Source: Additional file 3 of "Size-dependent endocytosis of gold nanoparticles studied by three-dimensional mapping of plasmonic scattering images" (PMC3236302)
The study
The authors use label-free dark-field microscopy to follow gold nanoparticles of different sizes (45, 70 and 110 nm) with living cultured human cancer cells (CL1-0 lung cancer and HeLa). The particles carry a DNA aptamer for the surface glycoprotein MUC1.

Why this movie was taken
It follows 45 nm particles with a CL1-0 cell. There is no fluorescent marker; only scattered light reaches the colour camera. Gold scatters yellow to orange; cell organelles scatter more blue and can look white where bright. In the paper's reference images, ring patterns are micrometre vesicles, and gold enclosed in a vesicle looks orange with a blue surround. Single panel, no printed clock or scale bar; these cells are about 20 µm across. Exposure 100 ms. The caption gives 5 min between images and 2 h in all, but the file has 312 frames, more than that implies, so time per frame is uncertain. The focal plane is not stated.

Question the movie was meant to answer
Where are the 45 nm particles relative to the cell over time, do they move, and do the particles or vesicles change in number, position or colour?

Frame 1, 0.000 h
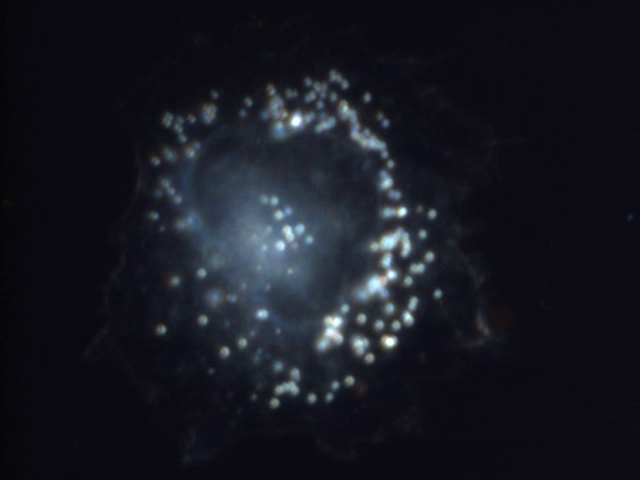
This is a single CL1-0 lung cancer cell, spread and attached, seen only by the light its own structures and any gold scatter. The nucleus is the large, dark, rounded area, optically smooth enough to scatter little. Around it the cytoplasm holds well over a hundred bright, blue-white granules, densest along one flank of the nucleus. They are probably lysosomes, late endosomes and lipid droplets, which scattering alone cannot tell apart. In cultured cells generally, dynein carries endosomes and lysosomes along microtubules toward the nucleus, which would fit this crowding. The small group projected over the nucleus probably lies in cytoplasm above or below it, as does the diffuse haze. The outer cytoplasm is thin and nearly empty, ending in a faint, angular margin with fine projections, as expected of an adherent cell.

The experiment asks whether 45 nm gold, bearing an aptamer for MUC1 at the cell surface, binds, is endocytosed and joins this vesicle traffic. So far gold is not conspicuous: a few small yellowish spots near the nucleus and a faint orange one outside the cell are candidates, but 45 nm particles scatter weakly beside organelles. The intact margin and distinct nucleus suggest a healthy cell; motion and uptake cannot be judged from one frame.

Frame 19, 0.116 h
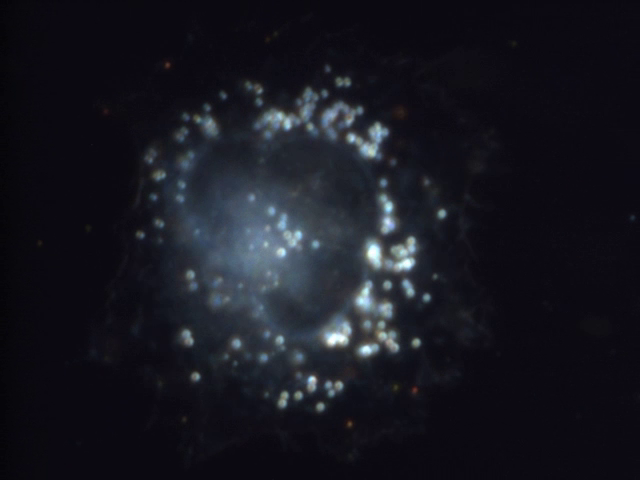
The cell keeps shuffling its organelles while gold-like particles begin to settle around it and, almost at once, to creep inward. Several small orange to red spots now lie over or near the thin outer cytoplasm. Two appear early over the lower margin: one creeps roughly half a micrometre toward the nucleus, while the other shifts briefly and then stays fixed. One near the opposite margin also edges inward, by about as much. Free 45 nm particles diffuse quickly, so these are probably tethered, either to MUC1 on the membrane or to the glass, and the moving ones are better explained by the cell surface. Their strong red suggests small clusters. Blurred orange patches that come and go, and the loss of the first frame's outlying spot, fit particles still drifting in the medium.

The granules move mostly over short distances. The chain along one side of the nucleus breaks, part of it gathers into a clump, and a gap opens and partly refills, as expected of motor-driven transport mixed with tethering. The group over the nucleus largely keeps its arrangement, so it is probably confined. No granule has clearly turned orange, so uptake is not yet shown.

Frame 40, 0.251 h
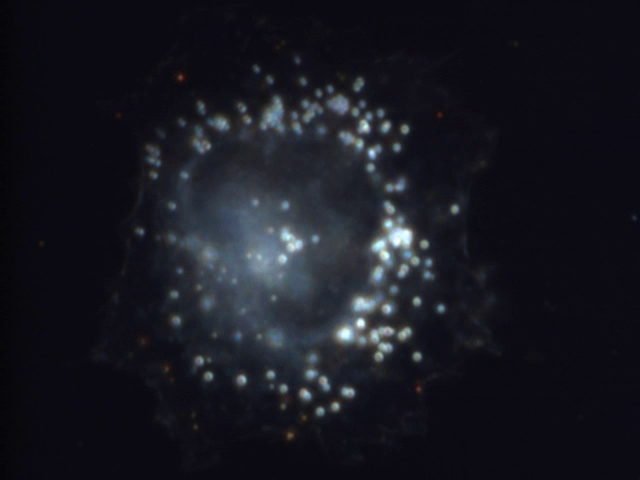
The cell appears to be hauling gold-like particles inward across its thin outer cytoplasm. Two red spots over one margin move steadily toward the nucleus, by roughly half a micrometre to just under a micrometre, while spots outside the cell barely shift, so stage drift cannot explain it. This slow, smooth, centripetal path fits particles bound to the membrane and coupled to retrograde actin flow; in fibroblasts, beads bound to the surface move at the speed of the actin beneath them (PMC5299216). Transport in endosomes just inside is still possible. Of the two spots over the lower margin, one goes on creeping inward before it is lost near the granules; the other stays put, perhaps held to the glass.

More particles are attaching: a red spot settles over the opposite margin and then edges inward, and orange spots join the lower fringe.

The granules beside the nucleus string into a chain, condense into a bright clump, then loosen again, as expected of continued microtubule transport and tethering. The nucleus and the granules over it also shift together, by about 0.3 µm toward the lower margin, while the cell margin stays attached. No granule has clearly turned orange, so inward movement is shown, but internalisation is not.

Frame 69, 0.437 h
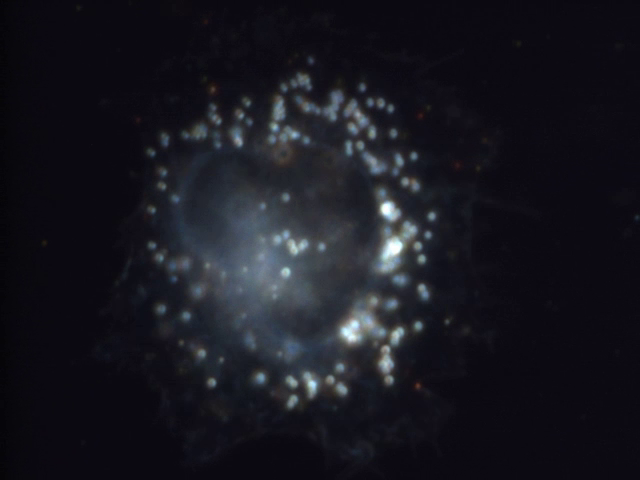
The cell keeps drawing surface-associated particles inward, now from opposite margins at once. The red spot I followed over one margin has travelled steadily, roughly 1.5 µm, to the edge of the granule ring. Its neighbour trails it, and the one over the opposite margin comes in the other way. Particles outside the cell barely shift, and the spot probably held to the glass stays put. On the nominal clock this is about 0.1 µm/min, within the range reported for actin flow in the lamellum of other cells (0.05–2.5 µm/min; PMC2535565). Such slow, converging, pause-free paths favour coupling to that flow over microtubule motors, though the frame interval is uncertain. New red spots appear, while the orange ones at the lower fringe fade, by detaching or leaving focus.

An orange ring appears near the nuclear edge and persists, creeping over the nucleus, and a fainter second one follows. They are probably out-of-focus gold on the upper surface, though gold-loaded vesicles are possible. The nucleus itself slides about another 0.3 µm toward the lower margin.

Several outlying granules also move inward, and the perinuclear chain re-forms, then breaks into separate clumps. Internalisation remains unproven.

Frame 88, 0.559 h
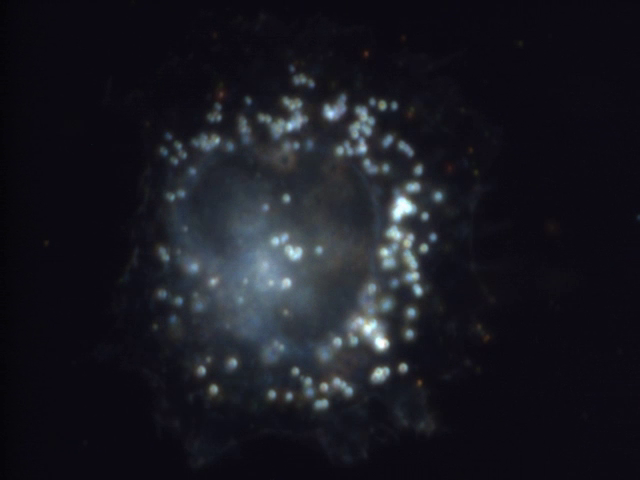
The cell goes on sweeping gold-like particles toward the nucleus while one patch of its lower edge ruffles. Red spots over both sides creep in by perhaps half a micrometre, while those outside the cell stay put and the one probably held to the glass barely shifts, which again favours retrograde actin flow. New spots appear over the outer cytoplasm, including an orange group near one margin, so binding probably continues.

Early in this interval, a thin curved fold rises at the lower margin and then persists as a wavy veil. It is probably an actin-driven membrane ruffle. Ruffles can close into macropinosomes, but none is seen forming here.

Both faint orange rings stay over the nuclear edge. Their similar look suggests defocused gold above the focal plane more than two loaded vesicles.

Granules on the sparse flank also shift inward, and the dense chain again joins and clumps. Over the nucleus, one granule takes a short step then stays, while its neighbours keep their arrangement. No granule clearly turns orange, so uptake remains unproven.

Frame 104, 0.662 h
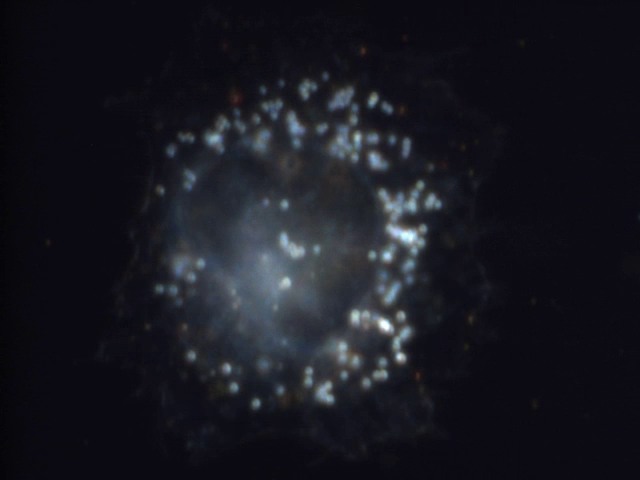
The cell keeps carrying red, gold-like spots inward across its thin cytoplasm. The leading spot reaches the outer granules after roughly another 0.6 µm, and spots over the opposite flank and lower fringe converge more slowly, while particles outside the cell barely move. One of these is the red spot I thought was held to the glass: it now creeps inward by about 0.4 µm, so it is probably on the cell and has only recently engaged the flow. The different speeds suggest that coupling to the underlying actin varies, though carriage in early endosomes remains possible.

The ruffle at the lower margin flattens into a faint, wrinkled veil. No bright vesicle pinches off there, so I see no evidence that it became a macropinosome.

The dense perinuclear band stretches into a chain, then gathers into separate clumps with short side arms, probably through opposing motor pulls and tethering. Over the nucleus, two granules swing into a curved row with their neighbours, and another loses its separate neighbour as the two draw together; docking or overlap is as likely as fusion. The orange rings persist but dim, and no granule clearly turns orange, so uptake remains unproven.

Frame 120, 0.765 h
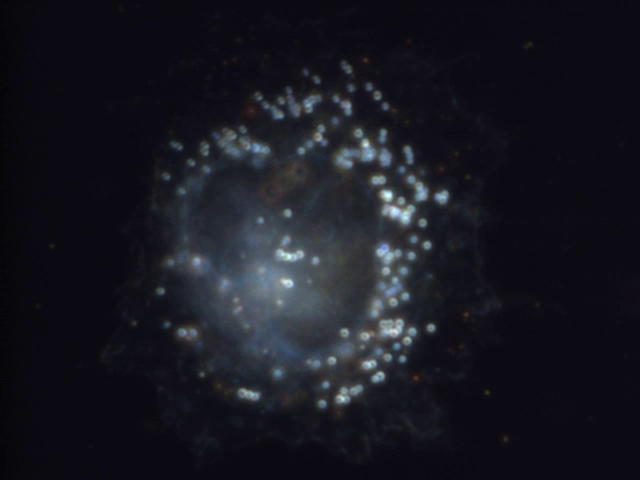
The cell continues to draw gold-like particles centrally while its packed organelles spread out along the nucleus. The leading red spot advances by about another 0.8 µm beyond the slight stage drift and now sits beside a row of granules. It stays red and separate, though blurred for part of the way, so it has reached the vesicle zone without visibly entering a vesicle. Other spots over the thin cytoplasm creep inward more slowly, while a new one outside the cell holds its place, probably on the glass.

The dense flank loosens from clumps into separate granules. For a while they line up in near-parallel files and then scatter, consistent with transport along shared microtubules. A small focus change sharpens many into rings, so these need not be new vesicles. Over the nucleus, the curved row straightens and holds; the pair that drew together resolves as two touching granules, favouring docking or overlap over fusion.

One orange ring at the nuclear edge gains a close neighbour, as the other fades. The new pair keeps its spacing, as expected of defocused gold on shared membrane. Uptake remains unproven.

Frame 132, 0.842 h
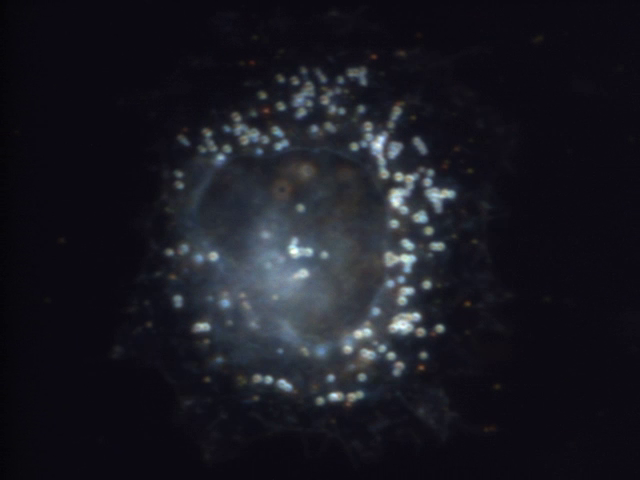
The cell keeps reeling gold-like spots inward and re-sorting its granules along shared tracks. After allowing for stage drift, shown by the particles outside the cell, red spots on at least three sides advance by about 0.3–0.4 µm. The leading one moves in among the granules yet remains red and distinct. The one over the lower margin that lay still early on is now clearly travelling inward too. More red and orange spots dot the outer cytoplasm, suggesting continued binding, although a focus shift, which also sharpens the nuclear rim and granule rings, may reveal some.

Beside the nucleus, one granule cluster compacts, then draws out into a file pointing away from the nucleus, as expected if opposing motors pull organelles along radial microtubules. Over the nucleus, one granule steps onto the end of the short row, making an L; they touch rather than visibly fuse.

The orange rings hold their places, and the faint patch that had faded beside them reappears, so it had probably only left focus. Small pinkish spots lie beside a bluish granule in the cytoplasm at the sparse flank: possible gold in vesicles, but they could simply overlap, so uptake remains unproven.

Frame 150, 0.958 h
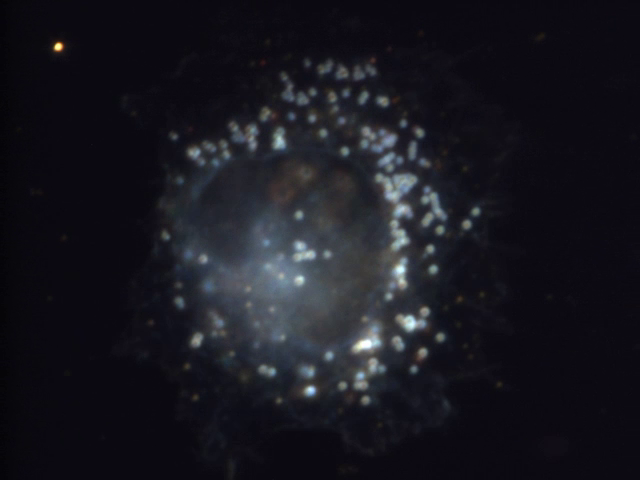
The cell keeps sorting its organelles in both directions, with packing at one place and export at another. Beside the lower nuclear edge, separate granules draw into a short file and then a compact, bright clump with a warm tint. That tint could come from gold in or on the vesicles, but crowded bright scatter or overlap explains it equally well. On the dense flank, two granules leave the ring and travel about a micrometre toward the margin, probably pulled by kinesin.

Over the nucleus, the touching pair becomes one round, bright spot and stays so. Fusion is now more plausible, though one granule could lie above the other.

The leading red spot dims but is still there among the granules, roughly 0.4 µm farther in and separate from its neighbours. The red spot from the lower margin reaches a white granule and stays against its side; that could be gold meeting a vesicle, or simple overlap. Several small warm spots stand out in the hazy cytoplasm, while the orange rings blur, so focus has probably shifted.

A very bright yellow-orange particle appears outside the cell only at the end, probably a gold cluster arriving from the medium. Uptake remains unproven.

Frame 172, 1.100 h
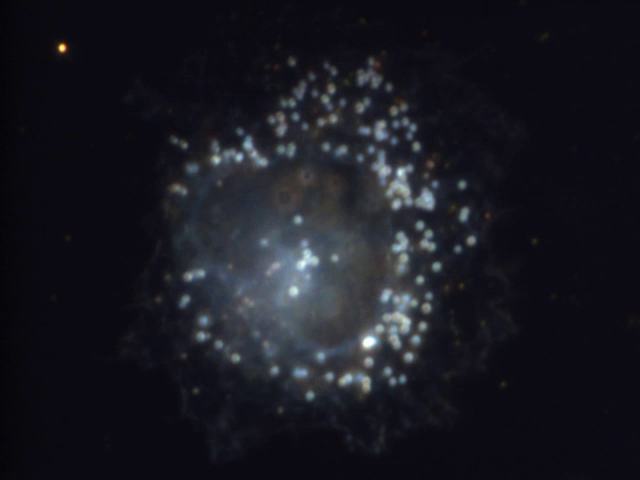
The cell keeps assembling and dismantling granule clusters, as expected if opposing motors and brief tethering act on shared microtubules. The warm clump beside the lower nuclear edge first separates into ordinary blue-white granules, then regathers as a warm-tinted file and ends as one very bright white spot. Because the tint returns with crowding, overlapping scatter now looks likelier than gold loading there. On the dense flank, clumped granules stretch into a chain leading outward, which breaks, leaving one compact group displaced toward the margin.

At the dense-flank margin a thin bright fold rises near 1.02 h and soon flattens into a veil, probably another actin ruffle; no macropinosome is seen. Just inside, an orange spot creeps inward by about 1.1 µm, while the bright particle outside moves only with the stage and has probably stuck to the glass. The leading red spot barely advances among the granules.

Over the nucleus, the L-shaped row folds into a tighter group and gains a neighbour, while the merged granule stays single. The nucleus has now slid about 1.6 µm toward the lower margin in all, carrying these granules. A warm haze has grown around the orange rings, probably defocused gold gathering on the upper surface. Uptake remains unproven.

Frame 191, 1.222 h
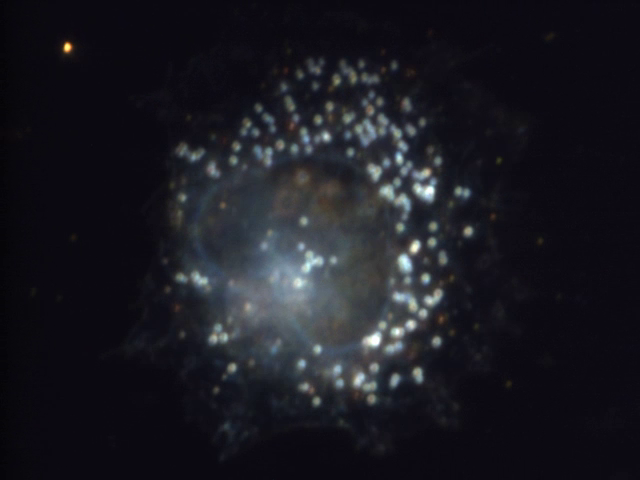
The cell again takes apart its brightest organelle clump, which shows that it was never one body. The white spot at the lower nuclear edge opens into a file of separate granules along the nuclear rim, regathers, spreads and partly condenses again. This supports overlap or reversible docking there over fusion, with motors probably shifting granules along shared tracks. New bright clumps form further up the dense flank, while granules above the nucleus spread sideways.

The short row over the nucleus stretches, then compacts. The round, possibly fused granule stays single and closes on it by perhaps half a micrometre. The haze beside them brightens as the rim sharpens into an apparent indentation, partly through a focus shift; it may hold organelle-rich cytoplasm.

An orange spot appears once outside the lower margin and is then gone, as expected of gold drifting in the medium, whereas the bright particle stays stuck. Gold on the cell keeps converging: the leading red spot advances about half a micrometre among the granules and sharpens, still red and separate, and an orange one outside the dense flank moves in by nearly a micrometre. None clearly enters a vesicle, so uptake remains unproven.

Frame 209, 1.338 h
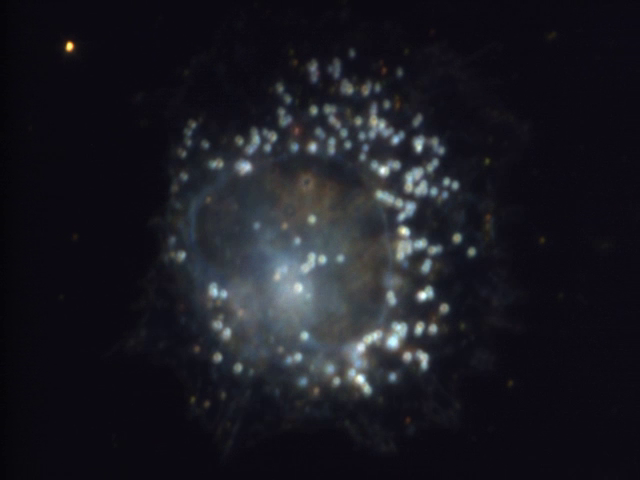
The cell carries one small organelle group inward as a unit. On the sparse flank, a row of granules closes into one bright spot, moves about a micrometre toward the nucleus, then reopens into separate granules. This fits dynein-driven transport with temporary docking, not fusion. The dense flank keeps cycling: its lower clump loosens, regathers and ends as a file, while short outward-pointing files form and break higher up.

Gold-like spots still move centrally. A yellowish one beyond the dense flank advances by roughly 0.7 µm. The leading red spot, now deep among the granules near the nuclear edge, gains only about 0.3 µm, still red and distinct. Those outside move only with the stage, and a new red spot at the lower fringe stays nearly fixed.

Over the nucleus, the round granule stays single and the gap to the row widens slightly. One orange ring gains a dark centre as straight fibres sharpen at the margin, suggesting focus nearer the glass and supporting defocused gold above. A warm pair sharpens beside the round granule, possibly gold in vesicles, but uptake remains unproven.

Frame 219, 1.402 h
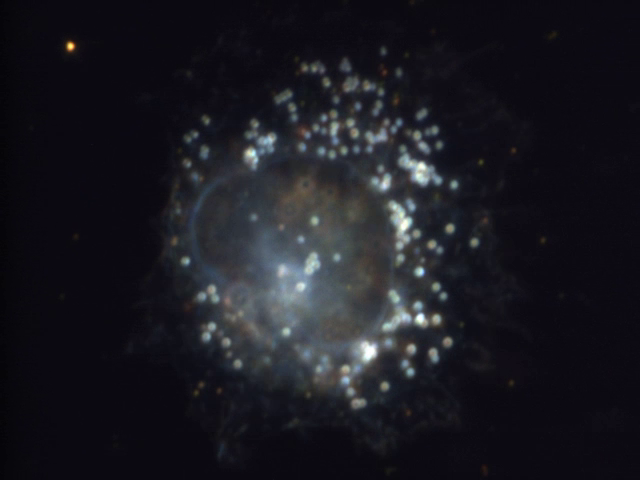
The cell gathers warm, gold-like spots in the hazy cytoplasm beside the nucleus on the sparse flank. A loose cluster appears there early and is brightest midway. It then dims and rearranges, ending as pinkish spots beside a faint ring roughly 1.5 µm across. The ring resembles a micrometre-sized vesicle, possibly with gold-bearing endosomes around it, making this one of the stronger uptake candidates so far. But defocused gold above the focal plane could also make a ring, and I see no particle enter.

On the dense flank, granules along the lower nuclear edge line up into a file with bright knots, then regroup into a compact clump, while another clump forms higher up, continuing reversible microtubule-based sorting. Over the nucleus, the short row folds into a tight stack, but the round granule barely moves.

The orange rings keep their positions, and more show dark centres, as expected of defocused gold. The bright particle outside stays stuck, while orange spots appear beyond the lower margin, probably still arriving from the medium.

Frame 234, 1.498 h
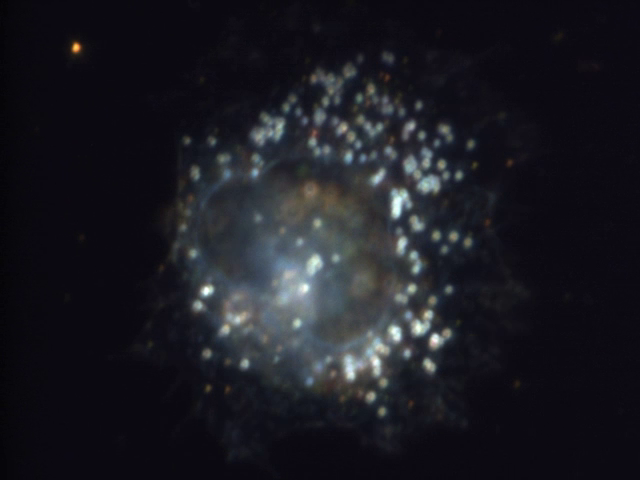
The cell holds warm, gold-like spots around one place in the hazy cytoplasm while reshuffling the organelles nearby. The faint ring there blurs and reappears, ending with pinkish to white spots along its lower side. Its recurrence in one spot fits a lasting vesicle with gold-bearing endosomes docked on it, though defocused gold remains possible and I see no particle enter.

On the dense flank, the upper clump tightens and then opens into separate granules, while the clump by the lower nuclear edge draws into a file and disperses, continuing reversible microtubule sorting. The stack and round granule over the nucleus barely move.

The lower nuclear rim sharpens into a lobed outline with haze in the notch, and one orange ring becomes more compact and brighter. Because the stuck particle outside also changes appearance, a focus shift probably contributes. After drift correction, spots at the lower fringe and beyond the dense flank still creep inward by roughly half a micrometre, as expected of continued retrograde flow; uptake remains unproven.

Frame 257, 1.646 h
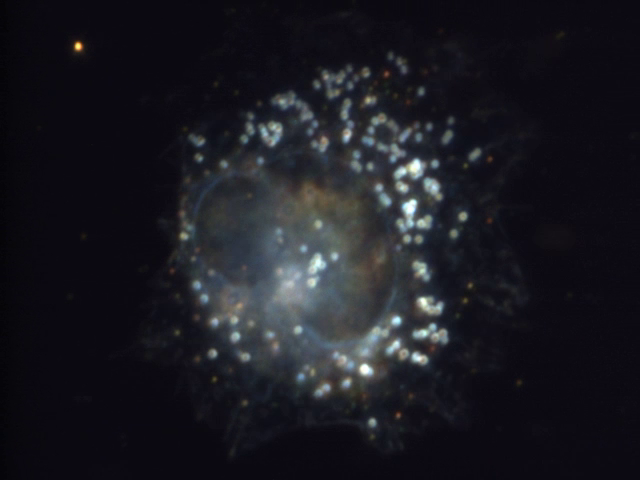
The cell clears organelles from the nuclear rim on the dense flank while still drawing gold-like spots inward. Granules there line up in a file along the rim, compact into a bright bar, then open and shift outward, leaving much of the rim bare. This probably reflects a shift toward outward, kinesin-driven transport. A granule in the lower fringe moves outward by roughly 0.6 µm early, then stays near the margin, perhaps tethered.

Beyond the dense flank, an orange spot advances about 1.1 µm after drift correction, and one at the lower fringe about 0.3 µm. A nearby red spot and those outside stay put, so coupling to retrograde flow varies.

Over the nucleus, the round granule joins the stack, but the bodies remain distinct, fitting docking rather than fusion. The orange rings blur around dark centres as the nuclear rim sharpens, and the warm haze around them keeps deepening, again favouring defocused gold, probably still gathering above the nucleus. On the sparse flank, white spots disperse from the faint ring, which persists with warm spots around it. It remains a candidate loaded vesicle, but uptake is still unproven.

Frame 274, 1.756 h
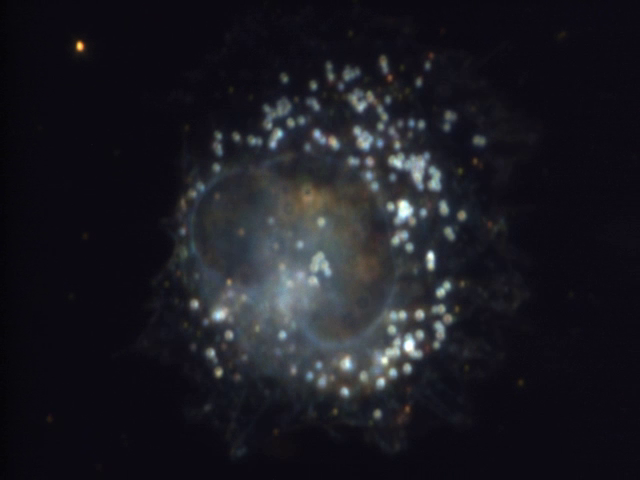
The cell brings some organelles back toward the nucleus, so the outward shift I inferred on the dense flank was local and brief. Near the lower nuclear edge, granules gather into a compact group, then open into files and a clump beside the rim, while the middle of the flank stays sparse. The granule I thought tethered in the lower fringe also edges about 0.5 µm inward, as expected if opposing motors alternate.

Over the nucleus, a lone granule closes on the stack, which opens into a wedge. The round granule separates slightly, then touches it again, strengthening the case for reversible docking.

On the sparse flank, warm spots and granules briefly form a file, then a bright white clump. Gold in vesicles is possible, but the faint ring is no longer clear there, weakening the loaded-vesicle reading.

Beyond the dense flank, orange-to-red spots probably advance 0.5–0.9 µm after drift correction, while one nearby barely moves. Orange spots still appear in the medium; uptake remains unproven.

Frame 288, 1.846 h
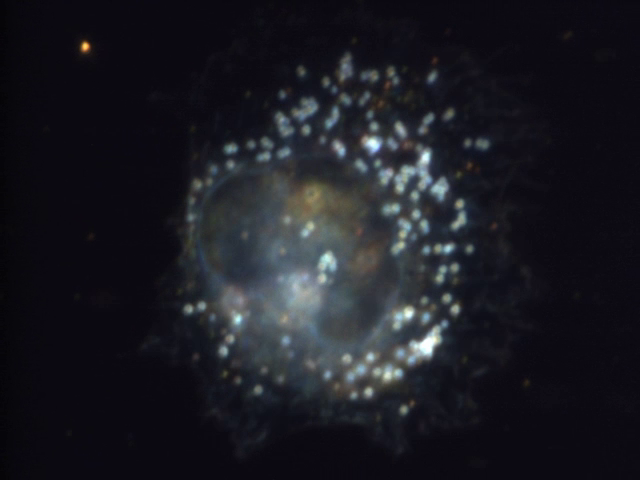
The cell refills the bare stretch of its dense flank, so granules are still being redistributed both along and away from the nuclear rim. The bright upper clump loosens, re-forms and separates again. Farther along, a short row of granules now occupies the formerly sparse middle. Near the lower nuclear edge, scattered granules gather, stretch into a file and condense into a bright bar somewhat farther out, probably through opposing motors and brief docking on shared microtubules.

Over the nucleus, two lone granules come together and touch, while the wedge closes into a compact stack. In the lower fringe, a granule travels about 1 µm along the margin, mostly in one fast step, then slows, ending beside an orange spot; proximity alone does not show gold loading.

On the sparse flank, the warm file and white clump disperse, leaving a rounded pinkish patch near the former ring. It could be the same vesicle returning or defocused gold. Red spots persist among the upper granules without clearly entering one, so uptake remains unproven.

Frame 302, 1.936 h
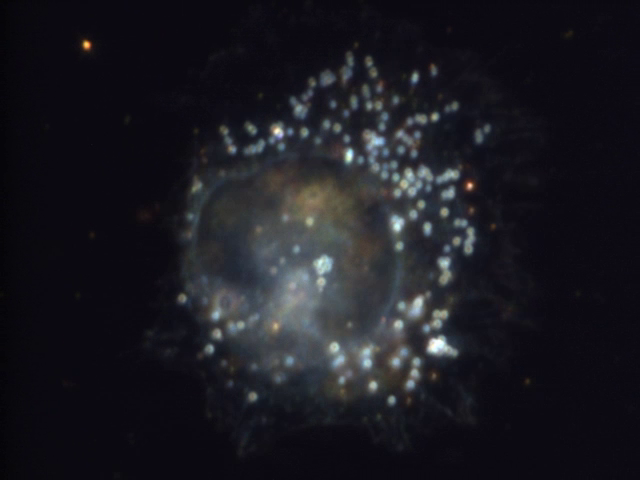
The cell picks up what is probably a gold cluster at its dense-flank margin. An orange ring appears there abruptly, lingers, then shrinks into a sharp red spot about 1 µm nearer the nucleus, after one backward step. The stuck particle outside barely shifts, so stage drift cannot explain this. Gold descending from the medium or upper membrane into focus fits best, and it shows that such a ring can be gold alone. This weakens my loaded-vesicle reading on the sparse flank, where the pinkish patch reopens as a dark-centred ring.

The dense flank again exports organelles: the bright bar opens into a loop, then condenses farther out, while granules leave the middle of the rim, probably through kinesin. Over the nucleus, the pair that touched at 1.846 h separates, so it had not fused. A third granule detaches from the stack and rejoins it. A new orange spot sharpens in the haze, but its depth is unknown; uptake remains unproven.

